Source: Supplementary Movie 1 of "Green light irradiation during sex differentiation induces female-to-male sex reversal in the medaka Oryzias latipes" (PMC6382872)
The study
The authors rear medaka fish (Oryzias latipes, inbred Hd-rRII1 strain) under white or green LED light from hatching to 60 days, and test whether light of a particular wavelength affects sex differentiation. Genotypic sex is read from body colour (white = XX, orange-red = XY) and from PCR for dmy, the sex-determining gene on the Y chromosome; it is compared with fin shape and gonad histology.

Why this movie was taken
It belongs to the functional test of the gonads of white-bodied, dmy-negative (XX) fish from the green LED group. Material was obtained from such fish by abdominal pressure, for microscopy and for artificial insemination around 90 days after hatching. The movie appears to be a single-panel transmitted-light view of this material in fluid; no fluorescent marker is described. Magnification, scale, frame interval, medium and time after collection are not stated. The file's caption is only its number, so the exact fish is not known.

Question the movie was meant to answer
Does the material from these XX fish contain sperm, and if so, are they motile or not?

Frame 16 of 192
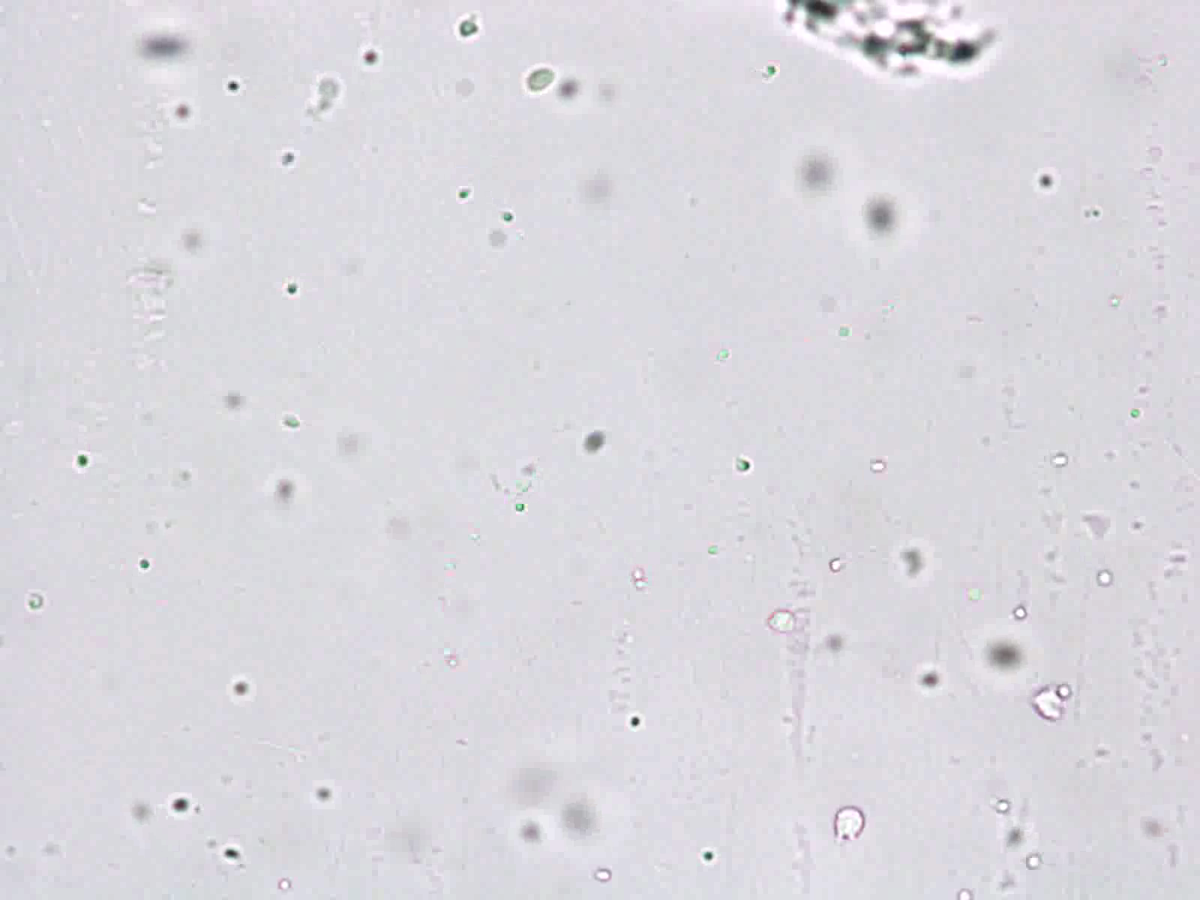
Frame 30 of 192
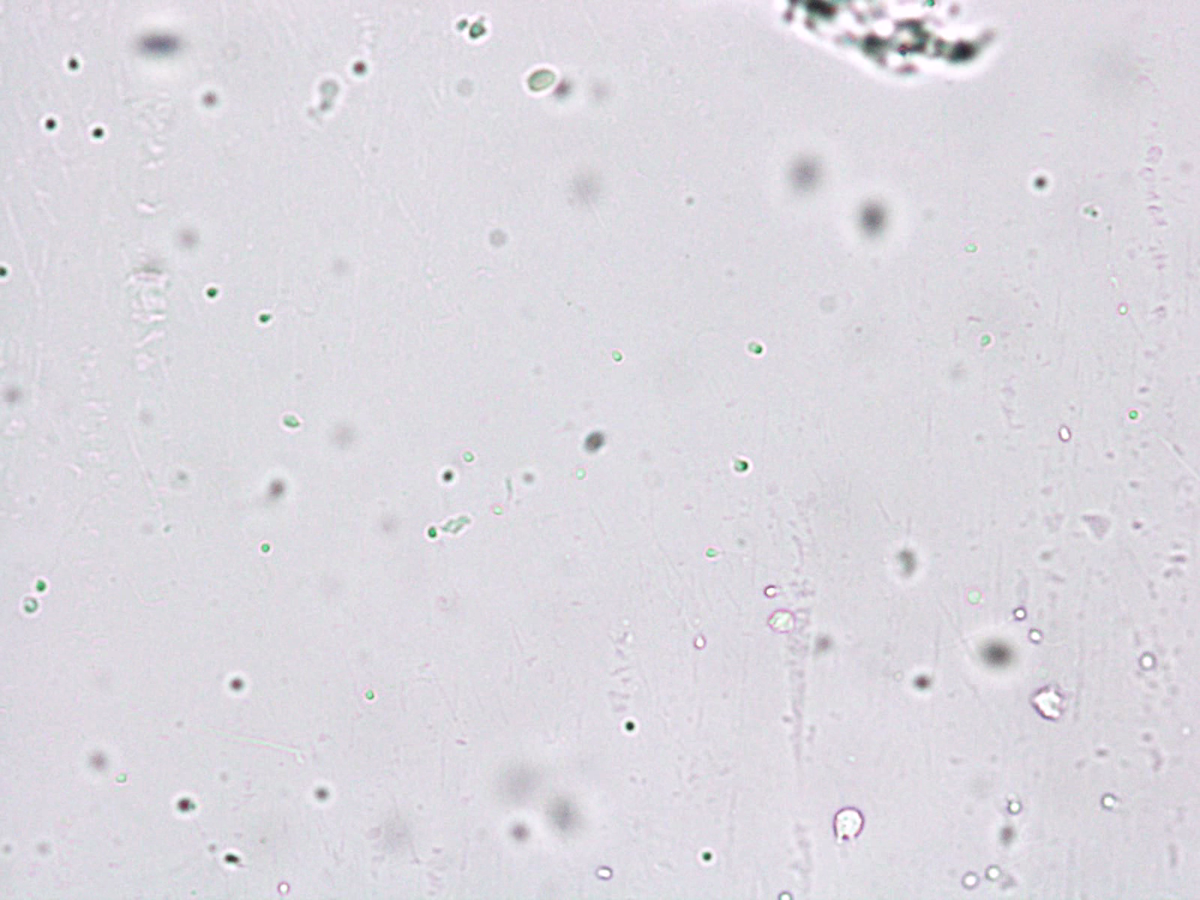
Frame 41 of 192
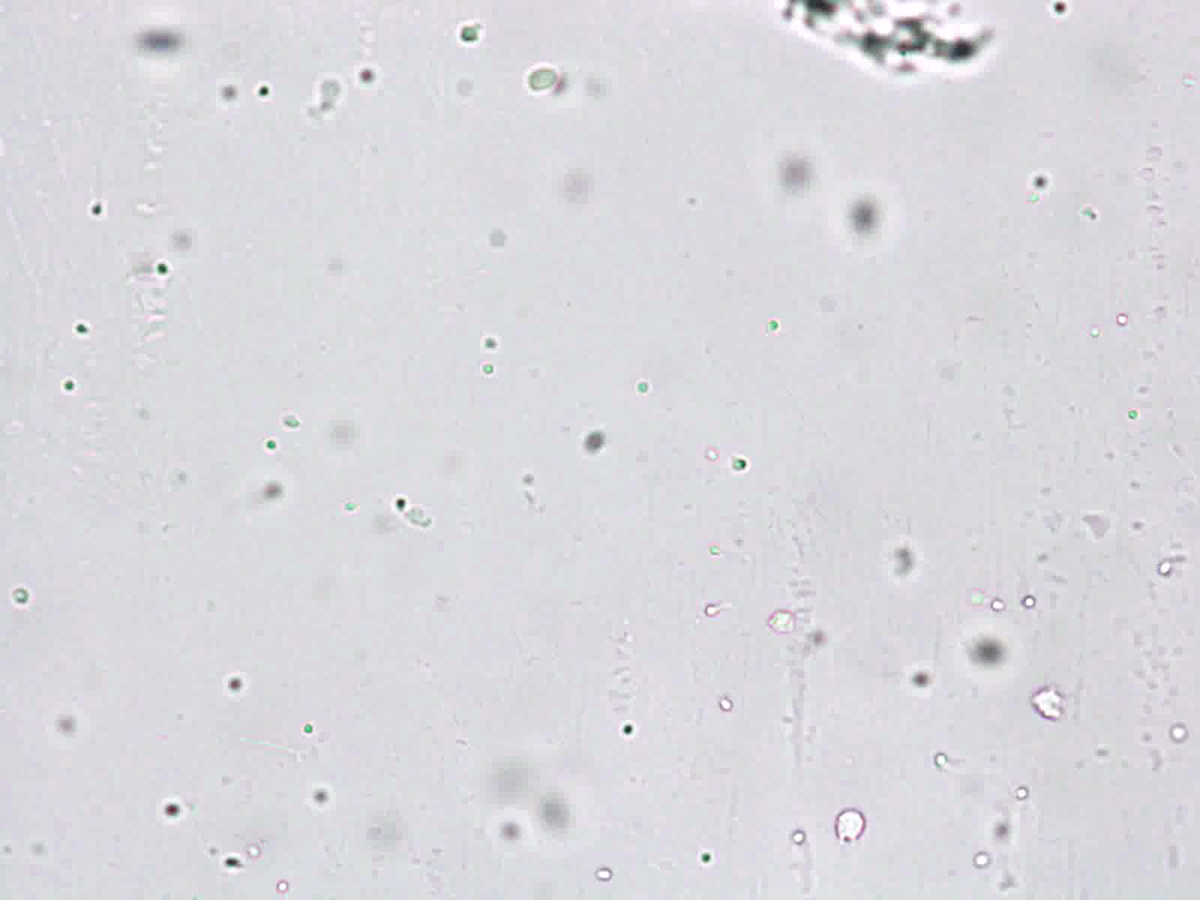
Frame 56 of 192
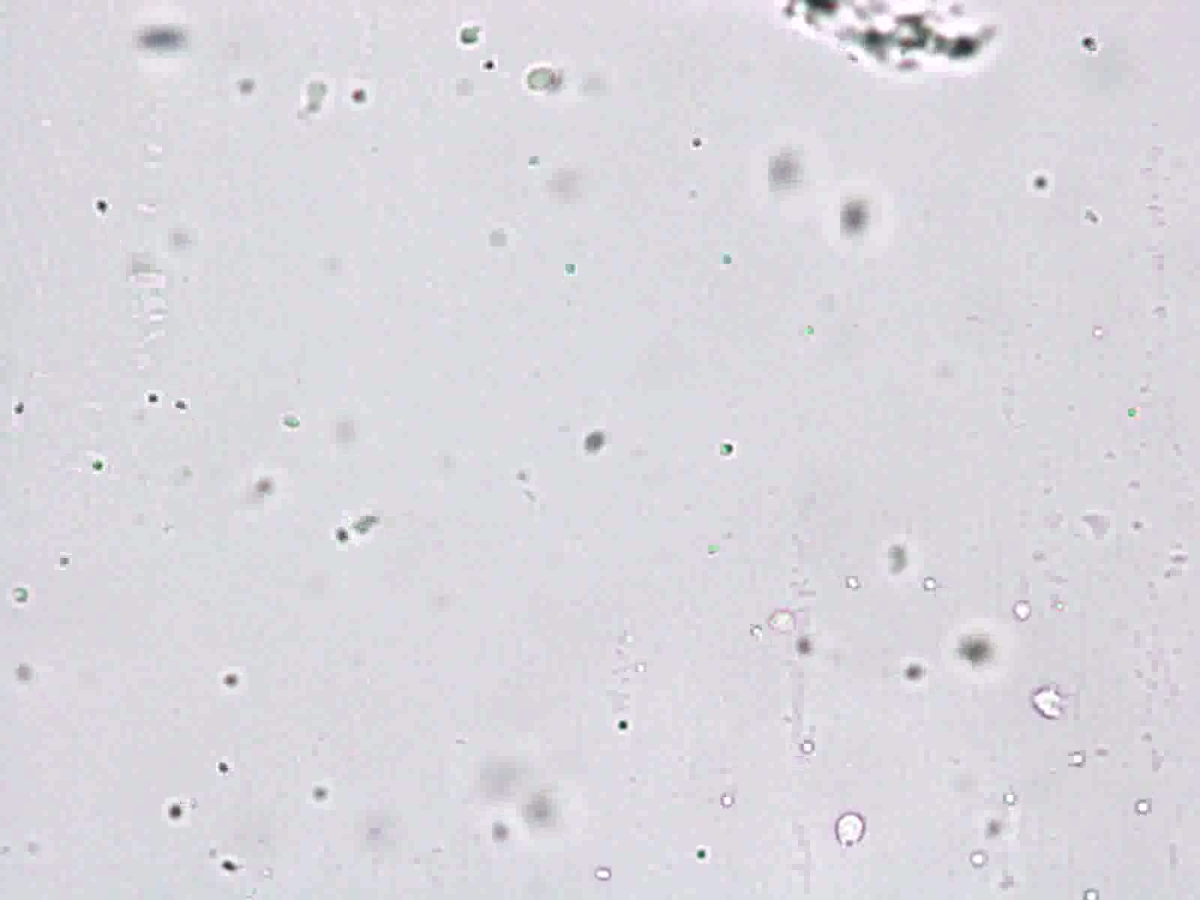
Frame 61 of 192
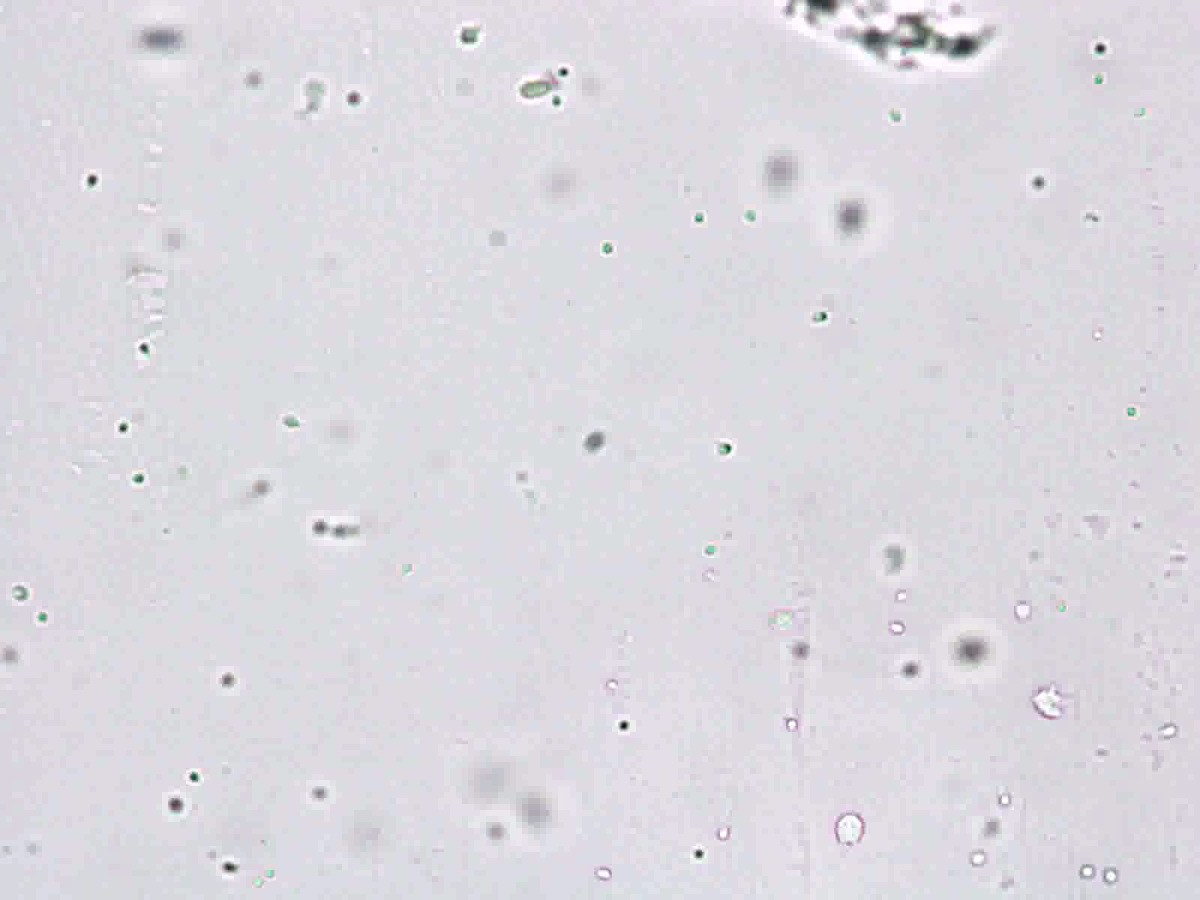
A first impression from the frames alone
A slow sperm follows a regular wavy, probably helical, path with a period of about 18-19 frames for almost the whole movie. Seen: linking the sampled views gives one slow body that advances rightward from about frame 11 to 192. Its path swings sideways with little loss of regularity. The upper turns fall near frames 25, 44, 61, 80, 99, 115, 134, 153, 171 and 190, and the lower turns near 17, 32, 50, 68, 88, 107, 126, 142, 163 and 181. From about frame 115 its forward advance is also stepped, nearly stalling around 121-126, 137-142, 159-164 and 175-181. In the first half its contrast alternates between dark and pale or bright at a similar rhythm (dark near 28, 44, 61 and 82; pale or bright near 39, 55 and 71-77), as if it moved up and down through focus. Established: a three-dimensional or asymmetric flagellar beat can drive helical swimming. Inference: this is a stable helical or precessing swimmer, and the slow period would be precession rather than the beat itself. The notes describe straight paths, arcs and loosely undulating paths, but no periodic path. The stable rhythm suggests constant beat mechanics and is the best clock in the movie.

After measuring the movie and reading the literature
A slow fish sperm on a corkscrew-like path
One slow sperm cell from a sex-reversed medaka swings sideways and fades in and out of focus about every 18 frames for ten turns, which most likely means a corkscrew-like path, while none of 18 other long moving tracks in the movie showed a swing as large and steady.

The movie was taken to show that material stripped from XX medaka contains moving sperm. Most swimmers cross the field on straight lines or broad arcs. One slow cell draws a scalloped line from left to right, and close-ups show it is one cell throughout.

What cannot be shown comes first. There is one such cell, one movie and no XY control. Depth is judged only from brightness, the tail is not visible, and scale and frame rate are unknown.

Tracking confirms the first reader's timing. The cell makes eleven upper turns, 18.3 frames apart with a spread of 0.67. Sideways position, forward progress, step length and brightness all peak at 18.5-18.7 frames. The swing is 10 px, about one head length, and each turn advances the cell about 40 px. Still and drifting objects lack the rhythm, and the 10-frame compression cycle does not match it.

The brightness rhythm suggests motion in depth. The head passes from dark to green to pale, and once to bright white, roughly a quarter turn out of step with sideways position in eight of nine windows. The lock beats randomised brightness at p=0.010. The ninth window fails, around a change of focus. Averaged images show the pale rear of the cell swinging from above to below the leading part, in both halves of the movie, so the body axis turns with the path.

One measurement speaks against a simple corkscrew: the cell also surges forward once per turn. I tested whether this was an error of the measured centre, and it was not (4.32 against 4.40 px). The path may be flattened or shaped by a wall. I therefore put a roughly helical path at 75%, with flat wavy swimming plus tilting at 20%. A fast wobble sampled too slowly is unlikely: there is no smear along the motion and the rhythm is too steady.

The rhythm is not a clock for the preparation. The target passes a common test in 8 of 8 windows. Among 18 other moving segments, 3 of 39 windows pass, at slower periods and about half the size. A second wavy cell has a period near 6.7 frames.

The paper says only that the sperm were motile; no figure opened plots a path. Helical swimming is well known in sea urchin sperm and in a minority of human and horse sperm. What is left as new is one probable example in medaka. It says nothing about sex reversal.

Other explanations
1. Planar wavy swimming near the glass, with contrast changed by body tilt or roll: about 20%. For: once-per-turn forward pulsing that survives the centroid test; one window without contrast lock. Against: full dark-to-bright-white reversal, about a quarter-cycle lag in eight of nine windows.
2. Stroboscopic alias of a fast head wobble: about 2%. Tested: no smear along the motion; width along minus across the velocity is -0.15 px2 and does not grow with speed (r=-0.21). This weakens the rival only if the exposure is not very short. Alternate turns also hold within 0.7 frame for ten cycles, which would need an implausibly steady beat (inference).
3. Joined tracks, stage shake, refocusing or compression: under 1%, although refocusing disturbs contrast near frames 80-95.
4. A contaminating flagellate and not a sperm: about 3%. For: two-part body, elongation 1.35 against 1.15 for other dark heads (size and focus not matched). Against: similar size, sperm abound.
5. An abnormal sperm (neck cytoplasm, folded tail) that rolls because of its asymmetry: compatible with the main explanation, untested. The rear lobe may be the midpiece; at least one fast cell also looks two-part (track 188).

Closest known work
Nearest: PMC4557273 (opened, passages). Sea urchin sperm swim on regular helices away from walls, radius 8.4 um, pitch 47.6 um, period 0.38 s, beat 43.5 Hz. Same: periodic helical path much slower than the beat. Differs: species, true 3D tracking, 20 cells. Left as new: one probable example in medaka.
PMC8249298 (opened, passages): most human and horse sperm swim on curvilinear paths with a twisted ribbon, a smaller fraction on helical or planar paths. Same: helices in a minority. Differs: mammals.
PMC11809349 (opened, passages): simulations link helical paths and head precession.
PMC4749565 (opened, passages): zebrafish sperm swim on low-curvature paths, and calcium release tightens them; no helix in the passages read.
PMC11208518 (opened, passages): medaka sperm by automated analysis, VCL 83 and VSL 74 um/s, ratio about 89%; no helical cells in the passages read. Here 58%, at another frame rate, so not directly comparable.
PMC7617974 and PMC4354980 (abstracts only): helical Chlamydomonas at 1-2 Hz; rolling mouse sperm.

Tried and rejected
Stage motion, refocusing, codec refresh and track swapping as source of the period: rejected.
Centroid shift as cause of the forward pulsing: tested and rejected. A tilted circular helix: rejected by the missing depth drift (inference).
Motion smear, as a sign of a fast wobble: not found.
Shared period in other swimmers: not found, 0 of 18 segments at the target's period and size; 3 of 39 windows passed the loose threshold at 24-26 frames. Some looser spectra of other tracks, including slow drifting objects, also exceeded 0.5 power with amplitudes up to about 5 px. The pipeline finds the target in both of its pieces, but small wobbles in fast cells may be missed through compression and dropped detections.
Body angle from moments: too noisy (R 0.1-0.6); phase-averaged images used.
Handedness and real units: not obtainable; the Figure 3B bar is labelled '10 mm'.

